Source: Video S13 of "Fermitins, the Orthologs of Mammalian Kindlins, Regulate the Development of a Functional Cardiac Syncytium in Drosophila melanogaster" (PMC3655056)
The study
The authors disrupt the two Drosophila Fermitin genes, Fit1 and Fit2 (orthologs of the vertebrate integrin regulator Kindlin-2), by mutation or heart-driven RNAi, and examine the structure and beating of the adult heart.

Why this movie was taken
It is one of a set comparing heartbeats across genotypes. This fly carries the Fit1Δ161 deletion and a UAS-Fit2 RNAi transgene, but no Hand-Gal4 driver to switch the RNAi on in the heart. By the general methods, flies were females aged 5-7 days, opened from the ventral side in artificial haemolymph to expose the heart along the dorsal cuticle; the heart over abdominal segments A2 and A3 was filmed. Single-panel greyscale video microscopy, no fluorescent marker; this is the raw heart video, not the frame-subtracted 'movement movie'. 300 frames show a representative 10 s, so about 0.03 s per frame. No scale bar, clock or labels; orientation is not stated.

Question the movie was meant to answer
How does the heart move in this genotype, in rhythm, in extent of wall movement, and in the timing of different regions relative to each other?

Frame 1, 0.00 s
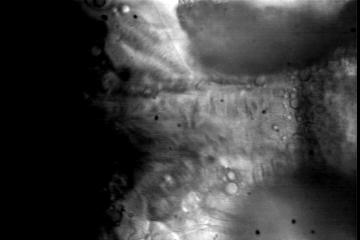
The fly heart is a tube of paired cardiomyocytes whose mostly circular myofibrils squeeze the lumen at each beat. It is myogenic: in other work, calcium entry and release trigger each contraction, and electrical coupling spreads it along the tube. Alary muscles and extracellular matrix tether the tube to the dorsal cuticle and help it reopen, with non-contractile pericardial cells alongside. Integrins link this contractile machinery to matrix, and Fermitins, with talin, support integrin adhesion. This fly lacks Fit1, but without Hand-Gal4 its Fit2 RNAi should be silent, so Fit2 presumably remains. The test is whether that suffices for regular, full and coordinated wall movement.

Here the heart appears to run lengthwise through the middle of the field, one margin sharp and the opposite one poorly defined among overlying tissue. Short transverse striations across it probably mark circular myofibrils, suggesting that contractile fibres are present, though unlabelled transmitted light cannot show whether their adhesions are normal. The rounded, droplet-like bodies alongside are probably residual fat or pericardial tissue. Striated, folded tissue reaches into the space between the margins, so the tube may be partly drawn in, but one frame cannot distinguish contraction, relaxation or arrest; rhythm, wall excursion and regional timing need the frames that follow.

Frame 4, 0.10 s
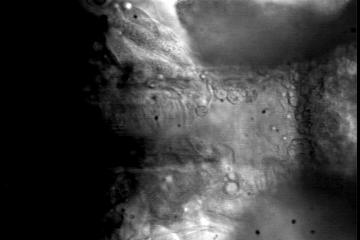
The heart is most likely relaxing and refilling, having begun the recording drawn in. Tissue at the two margins moves apart: the sharp edge shifts outward, and striated tissue on the opposite side shifts the other way, while the middle clears into a smoother, wider band. Most of this happens in the first 0.07 s and little afterward, as expected of a wall slowing toward full diastole. Rounded cell-like bodies and curved striations also sharpen, probably because the tissue moves through the focal plane, so apparent width is only a rough guide to excursion.

Underneath, calcium is probably being cleared from the cardiomyocytes, letting crossbridges detach while elastic tethers pull the tube open. Movement on both margins suggests the wall is still mechanically tied to its surroundings without Fit1. The visible regions open together within these few frames, but rhythm and regional timing need full beats.

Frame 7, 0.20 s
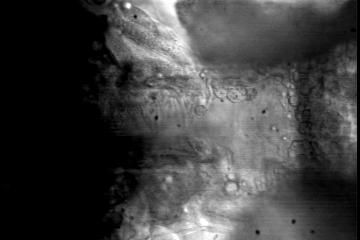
The heart stays relaxed through this interval and shows no new contraction, but it is still finishing its refilling. After the quick opening, the two margins creep apart a little further in opposite directions, by roughly a tenth of their stroke, and then settle. The folds and cell-like bodies along each margin drift outward with their own side, while specks on the optics stay fixed. That makes it a slow last stage of widening, not a tilt or drift of the whole preparation. Striations in the wall and outlines of neighbouring cells sharpen, probably as tissue drifts through focus.

Underneath, cytosolic calcium is presumably low and few crossbridges are attached. The slowing creep probably reflects viscoelastic wall and matrix, or late filling, as elastic tethers come into balance with the wall's passive tension. No region visibly twitches on its own during this pause. That fits coordinated relaxation without Fit1, but 0.1 s of quiet is too short to judge rhythm, and regional timing can only be tested at the next systole.

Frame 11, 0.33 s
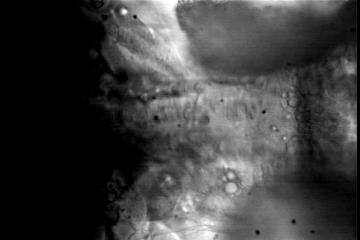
The heart now contracts: the rest ends in a rapid systole. The wall stays quiet until about 0.23 s, begins to shift by 0.27 s, then makes its largest move by 0.30 s and is still closing at 0.33 s. Tissue at both margins moves toward the midline, narrowing the clear middle, while specks on the optics stay put, so this is not stage drift. Transverse striations, probably circular myofibrils, come into view along the wall as the marginal cells blur, so some of the apparent change is movement through focus.

Underneath, a depolarisation has presumably let calcium in and triggered crossbridge cycling. Neighbouring tissue shifts with the wall, so some mechanical linkage persists without Fit1, plausibly because Fit2 remains. The two margins close together, but the tube may not close everywhere at once: the end away from the transverse dark band, with the fan-shaped tissue beside it, moves first, and the end beside the band follows within about a frame. A fast wave along the tube could produce this, though one beat sampled at 0.03 s is weak evidence. The preceding pause now reads as true diastole; rhythm needs further beats.

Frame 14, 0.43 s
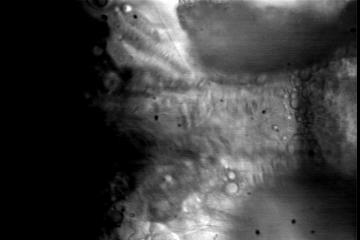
The heart reaches its narrowest point at about 0.37 s and begins to relax. Fine folds along the sharper margin become crisp then, probably because the wall slows almost to a stop between closing and opening. By 0.40 s a rounded cell on the tube slides lengthwise, before the tube has widened much. By 0.43 s both margins and the fan-shaped tissue tapering onto the sharper one, perhaps alary muscle, are moving outward, with about a third of the opening done. The fan has by then recovered its lengthwise shift but only part of its inward one, so lengthwise recoil appears to come first.

Underneath, calcium is presumably being pumped back into stores or out of the cell, so crossbridges detach and stretched tethers recoil. Earlier release in a neighbouring stretch of tube, or in longitudinal fibres, could explain the lengthwise slide. The neighbouring tissue moves along with the margin, again suggesting attachments that carry load without Fit1. The previous opening was under way at 0.00 s, giving a provisional beat period near 0.4 s; one interval cannot establish regularity.

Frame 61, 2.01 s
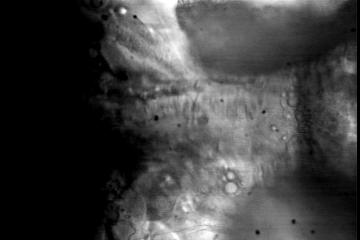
The heart is beating repeatedly at a fairly steady pace, and the current frame catches a new systole, almost complete. In the last cycle the wall closes from about 1.57 to 1.67 s, reopens mostly by 1.81 s, rests until about 1.91 s and has nearly closed again by 2.01 s. The five closings so far are 0.39 to 0.46 s apart, averaging 0.42 s, or about 2.4 Hz. The wall stays drawn in for about 0.15 s each time, so the pause between beats takes up most of the variation. In other work, young wild-type hearts opened this way beat at 1-3 Hz, with diastole more variable than systole (PMC5459509).

Both margins move inward and then outward, while the paired droplets beside the tube hardly move, so the wall is contracting rather than the preparation shifting. The fan-shaped tissue also slides lengthwise in systole, perhaps pulled by longitudinal fibres or neighbouring heart segments.

Pacemaking and calcium cycling therefore seem to recover fully between beats without Fit1, plausibly with Fit2 preserving adhesion; a longer record must test regularity.

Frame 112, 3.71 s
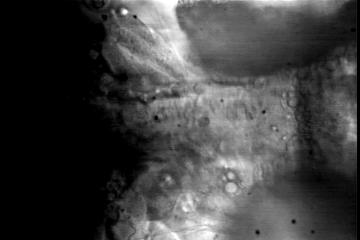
The heart keeps a nearly steady rhythm, with each beat returning the wall to much the same contracted and relaxed states. The wall is drawn in at 3.28 s, opens by about 3.44 s, rests until 3.61 s, barely stirs by 3.65 s, then closes sharply by 3.71 s, where it closely matches 2.01 s. Four beats between those matching states give about 0.42 s each, or 2.4 Hz. The first three take 0.41 to 0.42 s and the last about 0.46 s, lengthened by a longer diastole.

Closing is faster than opening, as expected if synchronised crossbridge cycling drives systole, while calcium removal and elastic recoil set the pace of relaxation. The diastolic plateau shows no flutter or extra twitch, which suggests stores refill without stray release. Both margins move together at this sampling. Small round cells beside the transverse dark band hardly shift, perhaps because they lie on non-contractile tissue. Without Fit1, pumping shows no visible decline so far, plausibly because Fit2 suffices.

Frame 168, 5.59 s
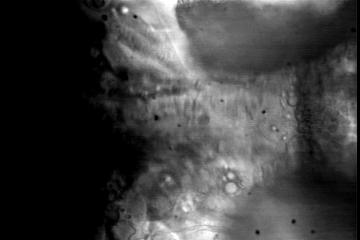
The heart still contracts and relaxes through its full earlier range, but its pace has slowed. At 5.15 s the wall is drawn in much as at 3.71 s and narrows slightly more by 5.18 s. It opens mainly between 5.22 and 5.32 s, rests widely open until 5.48 s, barely stirs by 5.52 s and is still closing at 5.59 s.

Four beats in a row are slow, 0.45 to 0.49 s apart and averaging 0.47 s, or about 2.1 Hz. The drawn-in phase still lasts about 0.15 s, closing still takes about 0.06 s and opening still takes longer, so contraction and recoil have not slowed. Diastole has lengthened, to about 0.3-0.35 s. That points to slower pacemaker depolarisation, though stretch or the dissection could contribute.

Both margins and the fan-shaped tissue still return to the same positions. The stretch of tube beside the transverse dark band follows the opposite end by about 0.02 s, less than one frame, as expected of a fast wave. Repeated loading therefore causes no visible detachment or dilation without Fit1, consistent with Fit2 sufficing.

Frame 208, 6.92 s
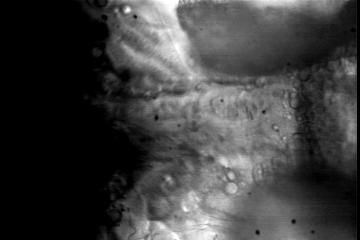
The heart keeps beating through its full range while its pace changes from beat to beat. One beat comes early, closing about 5.93 s, only 0.37 s after the last, following a short diastole of about 0.22 s. It draws the wall in as far as its neighbours, so even this shortened rest seems to leave time for calcium stores and crossbridges to recover. The next two intervals lengthen again to about 0.44-0.45 s, so the three beats average 0.42 s only because the early one offsets the slower two.

The latest beat is ordinary. The wall is just past full contraction at 6.49 s, largely reopens by 6.59 s, rests open from about 6.66 to 6.76 s, then closes through 6.82 and 6.86 s. It is narrowest near 6.89 s and is starting to relax at 6.92 s. Closing again takes less time than opening, about 0.05 against 0.08 s, as expected if crossbridges engage almost together and recoil waits on calcium removal.

Both margins still move together, without visible detachment or dilation. Fit1 loss alone still shows no obvious pumping defect, plausibly because Fit2 suffices.

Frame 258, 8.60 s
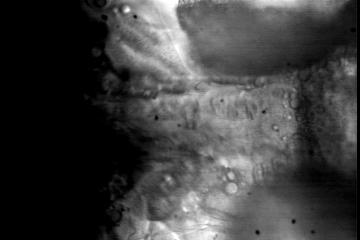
The heart has just passed another full contraction and is starting to relax, in nearly the same state as at 6.92 s. Four beats fit that interval at 0.42 s on average, but they quicken, from about 0.46 s to 0.39 s. The drawn-in phase stays near 0.15 s, so diastole is shortening and the pacemaker has probably sped up after the slower stretch. In the latest beat the wall is drawn in at 8.16 s, opens through 8.23 and 8.26 s, rests wide from 8.33 to 8.43 s, then shuts mostly by 8.53 s. Closure is again faster than opening.

In diastole the folded tissue along both margins parts around a clear middle, and in systole it fills it again. Both sides are mid-stroke at 8.49 s, with no visible lag between the margins. Calcium release and clearance presumably remain well matched across this change of rate, and adhesion still transmits force without visible wall detachment. Residual Fit2 plausibly explains this, though the movie cannot show Fit2 itself.

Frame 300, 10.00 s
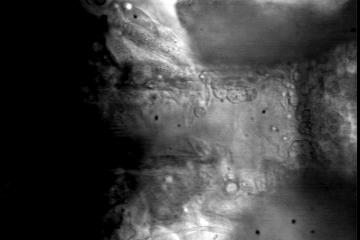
The heart ends the recording relaxed and open, after another complete beat. The wall rests open at 9.57 s, has barely moved by 9.63 s, closes through 9.67 s to its narrowest state at 9.73 to 9.77 s, is half reopened at 9.83 s and rests wide again from 9.90 s. The oval cells along the sharper margin ride inward and return to place, while the large droplet outside the opposite margin stays put, so the wall itself contracts and recoils almost fully.

The last three intervals are even, about 0.39-0.40 s each, so the pacemaker has settled at the quicker end of its range, near 2.5 Hz.

Both margins are mid-stroke together, with no visible arrest or progressive dilation. The stretch beside the transverse dark band still follows the other end by about 0.02 s, as in earlier beats, so conduction along the tube appears unchanged. Excitation, calcium cycling and force transmission thus appear intact over 10 s without Fit1. Fit2 probably compensates, but that needs comparison with driver-activated Fit2 RNAi, and subtle adhesion or myofibril defects remain possible.

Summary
The adult fly heart is a myogenic tube. Its cardiomyocytes presumably contract when calcium enters and is released, then relax as calcium is cleared and elastic attachments reopen the tube.

The recording opens just after systole, with most of the reopening done by 0.07-0.10 s. The heart rests, closes sharply from 0.27 s to its narrowest at 0.37 s and is reopening by 0.43 s. It closes 23 times in 10 s, 0.43 s apart on average (about 2.35 Hz; standard deviation 0.03 s, range 0.37-0.49 s). Intervals lengthen to 0.45-0.49 s between about 3.2 and 5.6 s, one shortens to 0.37 s just before 6 s, two or three return to 0.44-0.46 s, and after 7.3 s they settle near 0.40 s. Excursion shows no progressive loss, and the heart ends open at 10.00 s.

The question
The movie answers most of it for this one heart. Rhythm is regular with modest drift and no arrest or flutter. Wall movement is substantial and repeatable: 0.33 and 2.01 s match during closure, 0.00 and 6.92 s during reopening. Excursion cannot be given in micrometres, and focus changes blur the margins.

Both margins close together. Along the tube, the end away from the transverse dark band closes about 0.02 s before the end beside it, at every beat, as expected of a fast contraction wave. Orientation is not stated, so its direction along the body is unknown.

Companion movies give context, one heart each. A w1118 heart also beats regularly (about 0.47 s, with a regional delay near 0.01 s), as does a Fit1Δ161 heart (0.36 s). When Hand-Gal4 drives the Fit2 RNAi in Fit1Δ161, one visible region closes 26 times in 10 s and another 15, out of step. That fits the idea that Fit2 sustains coordination without Fit1, but single hearts cannot establish it.

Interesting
1. The pacemaker rate drifts while each contraction stays constant. The wall is drawn in for 0.14-0.16 s at every beat, whereas the open phase ranges from 0.22 to 0.35 s, so diastole absorbs nearly all the variation. In other young fly hearts, too, diastolic intervals vary more than systolic ones (PMC5459509). I am confident of the pattern, less of its cause, which could be pacemaker current, stretch or the dissection. Longer recordings with voltage or calcium imaging would test this.

2. The fan-shaped tissue follows a loop: its lengthwise slide leads its inward movement by about 0.02-0.03 s in closing and by more in opening. It slides toward the end of the tube that contracts first, so the travelling contraction may pull it before the local circular fibres tighten; longitudinal muscle is another candidate. Confidence is high for the loop, moderate for the cause; faster imaging with labelled muscles could separate them.

3. After rapid recoil, both margins creep outward in opposite directions through diastole, by about a tenth of the stroke. Slow filling or viscoelastic matrix could cause it. The creep recurs every beat, but focus also changes; volumetric imaging and matrix or alary-muscle perturbation would help.

